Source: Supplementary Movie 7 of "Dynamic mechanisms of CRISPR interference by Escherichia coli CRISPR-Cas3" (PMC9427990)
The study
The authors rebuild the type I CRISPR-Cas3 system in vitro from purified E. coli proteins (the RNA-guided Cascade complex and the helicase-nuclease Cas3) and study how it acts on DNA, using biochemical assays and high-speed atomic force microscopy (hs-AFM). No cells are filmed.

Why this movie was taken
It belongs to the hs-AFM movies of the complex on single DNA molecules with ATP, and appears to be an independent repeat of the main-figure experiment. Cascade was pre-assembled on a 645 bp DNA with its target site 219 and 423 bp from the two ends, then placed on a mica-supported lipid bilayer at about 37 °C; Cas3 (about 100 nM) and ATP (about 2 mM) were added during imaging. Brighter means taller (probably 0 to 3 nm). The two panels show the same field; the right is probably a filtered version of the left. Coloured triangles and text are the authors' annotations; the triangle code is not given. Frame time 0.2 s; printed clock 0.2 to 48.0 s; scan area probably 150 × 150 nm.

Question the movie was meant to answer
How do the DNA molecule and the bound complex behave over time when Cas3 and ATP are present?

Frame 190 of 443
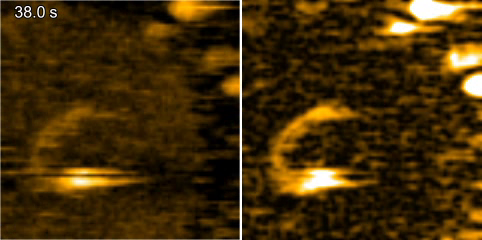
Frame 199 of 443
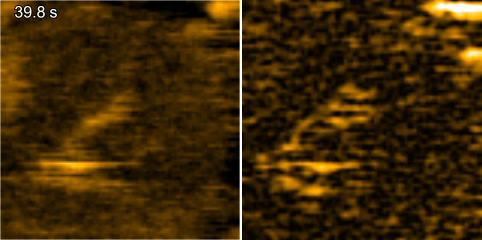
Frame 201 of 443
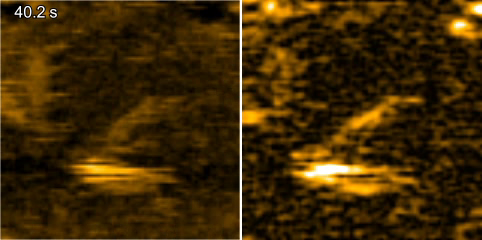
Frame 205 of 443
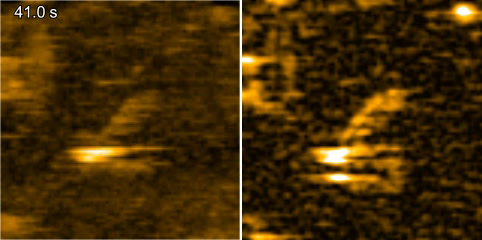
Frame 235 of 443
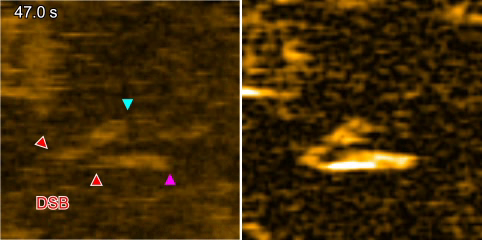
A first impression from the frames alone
DNA draws in abruptly and stays short before it separates at the bend. Seen: the free tip pulls in within about one scan at 45.8 s (frame 229) and does not re-extend. The two stretches separate lastingly at about 47.6 s (frame 238). The other stretch does not lengthen to match, so simple sliding around the bend fits poorly. Known: Cas3 uses ATP to translocate and can reel DNA before cutting. Inference: a short reeling burst followed by a double-strand break. Thermal coiling is a strong alternative, because the retracted DNA is blurred from 46.0 s.

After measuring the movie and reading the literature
DNA arm shortens before DNA breaks, already reported
In this one filmed molecule an arm of protein-bound DNA abruptly shortens and about two seconds later the DNA parts at the bend, as the authors label it; but the same molecule had lost and regained a similar length, unlabelled, eight seconds earlier, so the shortening alone does not prove motor pulling.

What could not be tested comes first. No movie images inactive helicase or nuclease with ATP, so the cause of the shortening is inferred. My volume test was inconclusive, and one event in this movie speaks against a unique link between shortening and reeling.

The event itself is seen, in one of one molecule. A DNA is bent around a bright object, with two free arms. The upper arm measures 128±3 pixels in the six scans before 45.8 s and 68±4 pixels at 47.6-48.2 s. The tip row falls within two scans, and the authors' tip marker moves 34 pixels in one. The automatic length is noisy in between and does not itself show a one-scan step. The lower arm does not lengthen: its extent stays at 116-122 pixels to 46.8 s, and hand traces suggest slight shortening. That argues against sliding. The link between the arms thins from 46.2 s and becomes a lasting weak gap from 47.6 s, relative brightness 0.52 falling to 0.10. The tall signal fades.

None of this is new. The authors print "reel" and "DSB" on these frames, describe the movie so, cite it in Results, and plot the same pattern for two sister molecules (Fig. 5b, Supplementary Fig. 20). By their labels, three of three ATP molecules break after shortening. Two of five labelled shortenings reverse, and Movie 6 is slower.

Reeling followed by cutting remains the best reading, about 55%. Cutting both strands needs ATP and active helicase in the paper's bulk assays, and Cascade-held Cas3 is known to reel DNA. Against it, the same molecule lost about 30% of its length at 37.4 s (234 to 163 pixels) and regained it by about 44 s, unlabelled, with no tall protein at its former site for three scans. This could be reel and release, or DNA lifting or coiling on the bilayer, as Movie 2 appears to show by eye. The bend later sits near 0.55 of the DNA, not at the 0.34 expected and roughly seen early (0.26-0.41). The link was sometimes weak before the event (0.20). About a third of the length never visibly reappears, and late lengths are too noisy to exclude changes.

Scan width is 150 or 200 nm depending on the source, so the loss is 37 or 50 nm. Verdict: observation confirmed in this molecule; interpretation partly supported; already in the source paper.

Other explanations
1. DNA coils or partly lifts off the bilayer, then the complex leaves or a nicked molecule parts: about 33%. For: the unlabelled reversible loss in this molecule; DNA curling and blur on lipid in Movie 2, seen by eye. Against: no clear re-extension to f250; no denser tip after f235, although protein loss confounds this.
2. DNA was already broken before 45.8 s and only collapsed then: about 8%. For: link ratio down to 0.20 in f205-216. Against: 0.41-0.65 in all six scans f223-228.
3. Imaging artefact or tip force as sole cause: about 4%. The right panel averages neighbouring scans, blurring timing; the raw panel also shows the shorter arm. Tip force as a contributor to the loss of protein or DNA is untested.
4. Sliding of DNA round the bend: unlikely, since the lower arm did not lengthen.

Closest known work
PMC9427990 (source; opened): same event, same movie, same interpretation. What is left over is only the length measurement of this molecule and the unlabelled 37.4 s loss and recovery.
PMC11603008 (review; opened by passage): nearest other opened paper. It summarises Loeff et al. 2018, in which Cascade holds Cas3, which reels and unwinds dsDNA. Same mechanism, without AFM or this break sequence in the passages read. Loeff et al. itself was not opened.
PMC5681550 (hs-AFM of Cas9 cleavage; search abstract only, not opened): same method, different enzyme.

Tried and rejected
Automatic skeleton lengths: inflated by noise spurs, trend only. Minimum-cost tracing: usable for f60-190, cuts across the bend in f197-228, so those totals were replaced by hand traces. Lower-arm extent after the break: discarded, since its left end belongs to the other piece. Permanent loss of the short arm at 37.4 s: rejected, because the total returned to 223-233 px. Volume conservation in the tip: inconclusive. Pull-in speed against published Cas3 rates: not used, because scan width is uncertain and no rate paper was opened.

